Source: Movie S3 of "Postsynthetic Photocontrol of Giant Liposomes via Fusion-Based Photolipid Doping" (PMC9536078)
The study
The authors add photolipids to already formed, cell-sized synthetic vesicles (GUVs) by mixing them with small photolipid vesicles, and test whether light can then alter the GUV membrane. There are no cells.

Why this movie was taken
It examines one kind of doped vesicle under UV-A. The GUVs are unlabelled DOPC with 5 mol% of the anionic lipid PA. The small vesicles added to them contain 96 mol% dazo-PC (a lipid with an azobenzene photoswitch in both tails), 3 mol% of the cationic lipid DOTAP and 1 mol% of the dye TexasRed-DHPE. The grey signal is TexasRed, which came only from the small vesicles. UV-A (330-385 nm) both excites the dye and switches dazo-PC from trans to cis; green light (510-550 nm) switches it back. Epifluorescence, 100x objective, single panel. The printed label "UV light on" marks illumination. Frame interval and scale are not given for the movie.

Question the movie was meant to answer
Does the vesicle's outline or shape change during UV-A exposure, and if so, how?

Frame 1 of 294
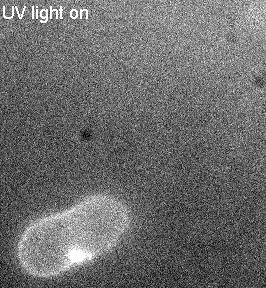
The vesicle is a closed bag of DOPC with a little anionic PA, and it has no proteins or cytoskeleton, so membrane area, enclosed volume, spontaneous curvature and tension set its shape. The small cationic vesicles stick to it by charge and can deliver dazo-PC and TexasRed by fusion or hemifusion. Because TexasRed came only from them, the continuous labelled rim shows that their material has spread around this GUV. The rim alone cannot distinguish lipid merged into the bilayer from a dense coat of docked vesicles. The intense patch on one flank is probably a cluster of small vesicles or a lipid aggregate, which could act as a local reservoir of photolipid.

UV-A bends the azobenzene tails from trans to cis. In other azobenzene-lipid membranes this enlarges the area per lipid and softens the bilayer, so a photoresponsive membrane should gain area faster than water can cross to change its volume. The movie tests whether that happens here.

The GUV is elongated, with a shallow waist between two rounded ends, so it already has more area than a sphere of its volume needs and is probably under low tension. UV-A is already on, so this is not necessarily the pre-switch shape; some dazo-PC may already be cis.

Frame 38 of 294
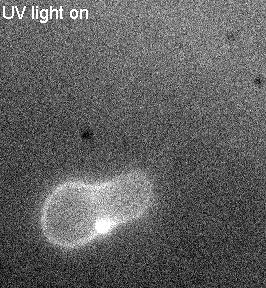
The vesicle is losing the near-symmetry of its two ends and becoming pear-shaped. First its flank opposite the aggregate flickers, indenting, flattening almost straight and indenting again, while the ends stay similar. Then one end swells by about a tenth in width, the other narrows by roughly a sixth and the waist tightens. The labelled membrane stays continuous, with no separation or visible rupture.

The flicker shows a soft bilayer under little tension, which can shift area and volume between lobes at low energy cost. Area gained from cis dazo-PC, or an area imbalance between the two leaflets if photolipid sits mainly in the outer one, would both favour a pear over a dumbbell. That is probably what is happening, but thermal shape fluctuation remains possible, since no frames before UV-A show how this vesicle behaved.

The smaller lobe's rim is now blurred while the larger one's stays sharp, so the vesicle has probably tilted, which exaggerates the asymmetry and shortening. The bright aggregate travels with the drifting vesicle and keeps its place on the waist flank, so it is attached; whether it helps position the constriction is open.

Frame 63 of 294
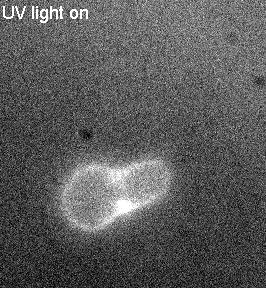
The vesicle keeps its pear shape while its waist becomes better defined. Midway the side of the waist opposite the aggregate flattens almost completely, then it indents into a clear notch. This back-and-forth fits a soft, low-tension membrane, though rotation of the vesicle could produce some of it.

The smaller lobe's rim has come into focus as the larger one's softened slightly, and the lobe is still clearly smaller, so the asymmetry is real and not mainly the tilt I suspected earlier.

The stronger TexasRed signal across the waist probably comes from neck membrane above or below focus, or from lobes overlapping in projection. It need not be a partition, and one focal plane cannot show how narrow the neck is. Excess area, or a larger outer leaflet, would favour such a constriction, but nothing here separates these causes. The lobes remain joined, and the aggregate stays at the waist, which suggests firm attachment but not that it causes the constriction.

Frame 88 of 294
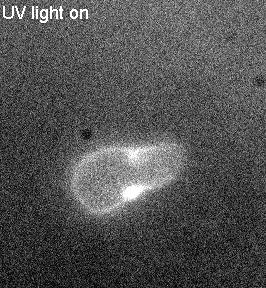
The vesicle is relaxing its waist instead of pinching further. The notch opposite the aggregate shallows progressively until that side is nearly straight, the waist widens slightly, and the body becomes modestly longer. The pear asymmetry persists. The constriction of the previous interval was therefore reversible under continuous UV-A, as expected for a soft bilayer with spare area. Tilting probably contributes, since the smaller lobe's rim blurs again at the end, so the lengthening is not evidence of new membrane area.

The TexasRed signal that bridged the waist has contracted to a compact patch at the former notch, leaving the space between it and the aggregate much clearer. That favours out-of-focus or overlapping membrane over a partition, and the lobes probably share one lumen. The patch outlasts most of the notch, so it may be folded membrane or a second small-vesicle deposit. If it is a deposit, two attached masses could locally bias bending at the waist, but this is a guess.

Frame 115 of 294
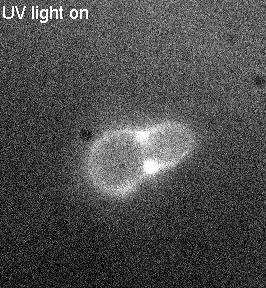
The vesicle is tightening its waist again at the same site, so the relaxation I described last time was temporary. The side opposite the aggregate stays nearly straight at first while the smaller lobe elongates. It then indents, the neck narrows modestly and both lobes round up. Under continuous UV-A this looks like a low-tension bilayer moving around a preferred two-lobed shape, rather than steady progress toward fission. Focus passes from the larger lobe to the smaller, so tilt probably contributes to the apparent change.

The second TexasRed patch becomes compact and stays at the waist whether the notch is shallow or deep, which weakens my idea of a transient fold. It is probably another deposit, or both patches are cuts through one labelled collar around the neck; the faint signal reappearing between them fits a collar but also out-of-focus neck membrane. Either could pin the constriction, though material may simply settle where the neck forms. The lobes remain joined, with no visible rupture.

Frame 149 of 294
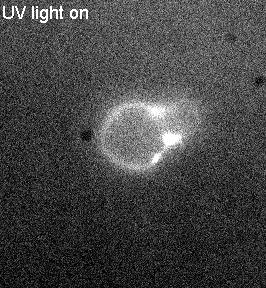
The vesicle is holding its two-lobed shape, with the large lobe rounding toward a sphere while the neck stays open. Early on, the smaller lobe rounds and both flanks of the waist are clearly indented. Then its rim blurs as the large lobe sharpens, so the vesicle has probably tilted again; this can account for much of the apparent shortening and the weaker notch opposite the aggregate. The two waist patches end about as far apart as they began, so the neck shows no net narrowing toward fission.

A third TexasRed spot sharpens on the large lobe's rim, where the membrane was already somewhat brighter, and then lies progressively nearer the aggregate. It is probably a docked small-vesicle cluster drifting in the fluid bilayer, though rotation could mimic this. If the movement is real, it favours material collecting at an existing neck over deposits having created it. UV-A continues, but these frames give no clear sign of further area gain.

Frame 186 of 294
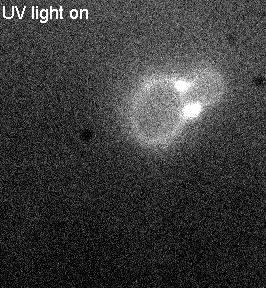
The vesicle keeps its two-lobed shape and rocks, with no secure narrowing of its neck. The two waist patches end about a seventh closer, but their spacing follows the plane in focus: it is wide while the large lobe is sharp, drops quickly when the smaller lobe sharpens, widens again as the large lobe returns, and falls once more as that lobe softens at the end. Tilt or rolling of an unchanged neck could therefore explain most of the approach. When in focus, the smaller lobe is a nearly round bud with a clear notch, so that form already exists and is probably hidden by blur at other times rather than made and reabsorbed. Some excess area or outer-leaflet expansion from cis dazo-PC could favour it, but the lobes remain joined and the patches stay well apart.

The patch opposite the aggregate condenses and stays compact through the rocking, which favours a real membrane-bound deposit, while the aggregate itself blurs when the bud is sharpest, as expected if the vesicle rolls. The third spot moves slightly nearer the aggregate, then is lost as its rim defocuses. A faint streak later reappears on that rim, so merger is unproven and my earlier inference that it was drifting to the neck remains open.

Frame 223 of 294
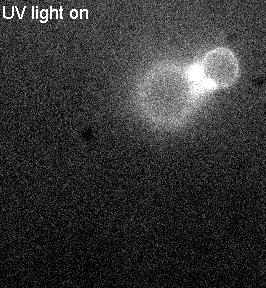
The vesicle is now clearly constricting its neck, and the smaller lobe has become a nearly spherical bud. The two waist deposits approach slowly at first, then faster midway, until their TexasRed signals touch and join. Their separation falls by about two-fifths before they can no longer be told apart. Notches deepen on both sides and the whole body lengthens slightly, so this goes beyond the earlier reversible flattening.

Two near-spheres joined by a narrow neck is a shape lipid bilayers adopt when they have excess area and prefer to curve outward, as when protein bound to the outside gives the membrane spontaneous curvature (PMC7021675). Cis dazo-PC concentrated in the outer leaflet could probably supply both conditions, though UV-A causation still lacks a dark control. The deposits may also adhere and help hold the neck.

The bud's rim sharpens as the large lobe blurs, which could account for the first part of the approach. The later part continues while the bud stays in focus, so tilt alone is unlikely to explain it; rolling about the long axis could still exaggerate it, since the deposits change relative size. Their glare hides the neck: the bud remains attached, but whether the lumens still connect, or fission has occurred, cannot be judged.

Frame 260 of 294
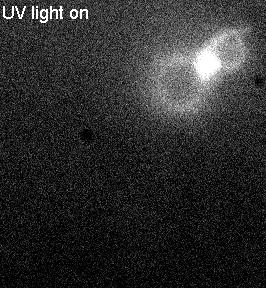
The vesicle now holds a tight two-sphere shape. Its waist deposits have gone from two touching lobes of TexasRed signal, still distinguishable midway, to one compact rounded mass that persists to the end. A closed neck that brings adhering deposits together would do this; rotation stacking one over the other, with glare filling the gap, remains possible. The lobes drift together at nearly constant spacing, so they stay attached, by a neck or by deposit adhesion, and fission is still unresolved.

A faint labelled projection appears late. It first points outward beside the neck, then a streak lies along the bud's flank and extends past its far end, making the bud look pointed. This is probably a thin lipid tubule swinging from the neck region, although a bud deformation or a separate strand could look similar as both rims blur. An outward tubule would fit surplus outer-leaflet area from cis dazo-PC, but the frames do not show where it came from.

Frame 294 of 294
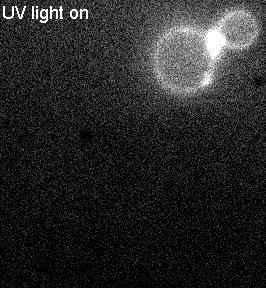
The vesicle finishes as two rounded lobes, a large one and a smaller bud, still moving as a pair. After brief defocus both rims sharpen together, showing that the two-sphere form is not created by tilt. The rims seem not to meet directly: the TexasRed deposit bridges them, with a short extension toward the bud midway. A narrow neck or lipid tether could lie inside it, or fission may already have occurred with adhesion holding the pair; glare prevents a decision.

The joined deposit now looks elongated across the junction, so its earlier roundness was partly blur. The bud is not pointed; a faint separate streak beyond it midway favours a strand or tubule, later lost from view. A TexasRed spot on the large lobe persists, so the earlier third spot may never have merged.

Overall, the outline went from dumbbell through pear to budded pair during UV-A. Excess area and outer-leaflet expansion from cis dazo-PC probably explain this, but without a dark or green-light phase, causation and reversibility remain untested here.

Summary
This protein-free GUV takes its shape from membrane area, enclosed volume and leaflet asymmetry. TexasRed from the small cationic vesicles labels its rim throughout, so their lipid has probably merged with it or coats it. In other azobenzene membranes, UV-A enlarges the membrane area and softens the bilayer (PMC10625111). Times are frame numbers, because no interval is given.

UV-A is on from frame 1, when the vesicle is a shallow-waisted dumbbell carrying one bright deposit. Its flank flickers, then by frame 38 it is pear-shaped, and by frame 63 the waist is notched. It relaxes by frame 88 and tightens again by 115, as a soft, low-tension bilayer would. By 149 it still has an open neck, with deposits on both sides. To 186 it mainly rocks, and the apparent neck width follows focus. By 223 the neck is clearly narrow, the smaller lobe is a near-spherical bud and the deposits have joined. The two-sphere form persists to 294 without visible rupture. Outer-leaflet expansion by cis dazo-PC could drive this. Glare hides the neck here, but a companion movie argues against lasting fission.

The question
Yes, the outline changes during UV-A: a nearly symmetric dumbbell becomes a pear, then a large lobe with a tightly necked bud. Frames 1, 63, 223 and 294 show this, and at 294 both rims are sharp, so defocus or tilt does not explain the end shape. The path is not steady: the waist relaxes and tightens between frames 63 and 115, and tilt complicates frames 149 to 186.

This movie alone has no pre-UV, green-light or photolipid-free comparison. Two companion movies from the paper help. One (la2c01685_si_005) opens under UV-A with what is almost certainly this vesicle: lobes of the same size, the same deposit at the junction and the same spot on the large lobe. After the switch to green light the neck opens and the bud merges into one tapered, egg-shaped body within roughly ten frames. The lobes were therefore probably still connected, although fission followed by refusion is not strictly excluded. In the other (la2c01685_si_003), a nearly round vesicle is already elongated in the first UV-A frame and rounds up again in green light. Together they support photoswitching as the cause and show that the shape can be reversed. They also suggest that the dumbbell at frame 1 was already partly a UV-A response. A photolipid-free control under the same light is still missing, so slower contributions from illumination damage, osmotic change or adhesion by the deposits remain possible.

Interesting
1. The neck forms where TexasRed deposits sit, while a spot on the large lobe persists to frame 294. Deposits might locally bend or glue the membrane, or settle at existing necks. Co-location is certain, causation uncertain. In the companion movie the neck reopens with the deposit still attached, so any glue does not lock it shut. Compare vesicles with and without deposits, using confocal stacks.

2. As the smaller end shrinks in width by roughly a quarter, the large lobe grows by about a sixth. This fits fluid and membrane passing from one lobe to the other through an open neck, until nearly spherical lobes remain. Total area and volume cannot be settled: tracing the rim suggests a modest loss of both, while tracing the outer edge suggests almost none. The movie thus gives no evidence of further area gain after frame 1, and slow narrowing could come from leaflet asymmetry, water loss or membrane stored in deposits. Confidence is moderate for the transfer and low for totals. Measure 3D volume with an enclosed dye and controlled osmolarity.

3. A faint labelled strand appears near the bud around frame 260. It could be an outward tubule storing surplus outer-leaflet membrane, or a separate lipid strand. The vesicle in la2c01685_si_003 carries a similar strand at its deposit in green light, before UV-A, so such a strand need not be made by the switch. In vesicles given azo-PC from outside, UV did turn existing protrusions into tubule networks that retracted in blue light (PMC10625111). Confidence is low. Fast confocal imaging with a GUV-lipid dye, plus UV-A/green cycles, would test its origin.

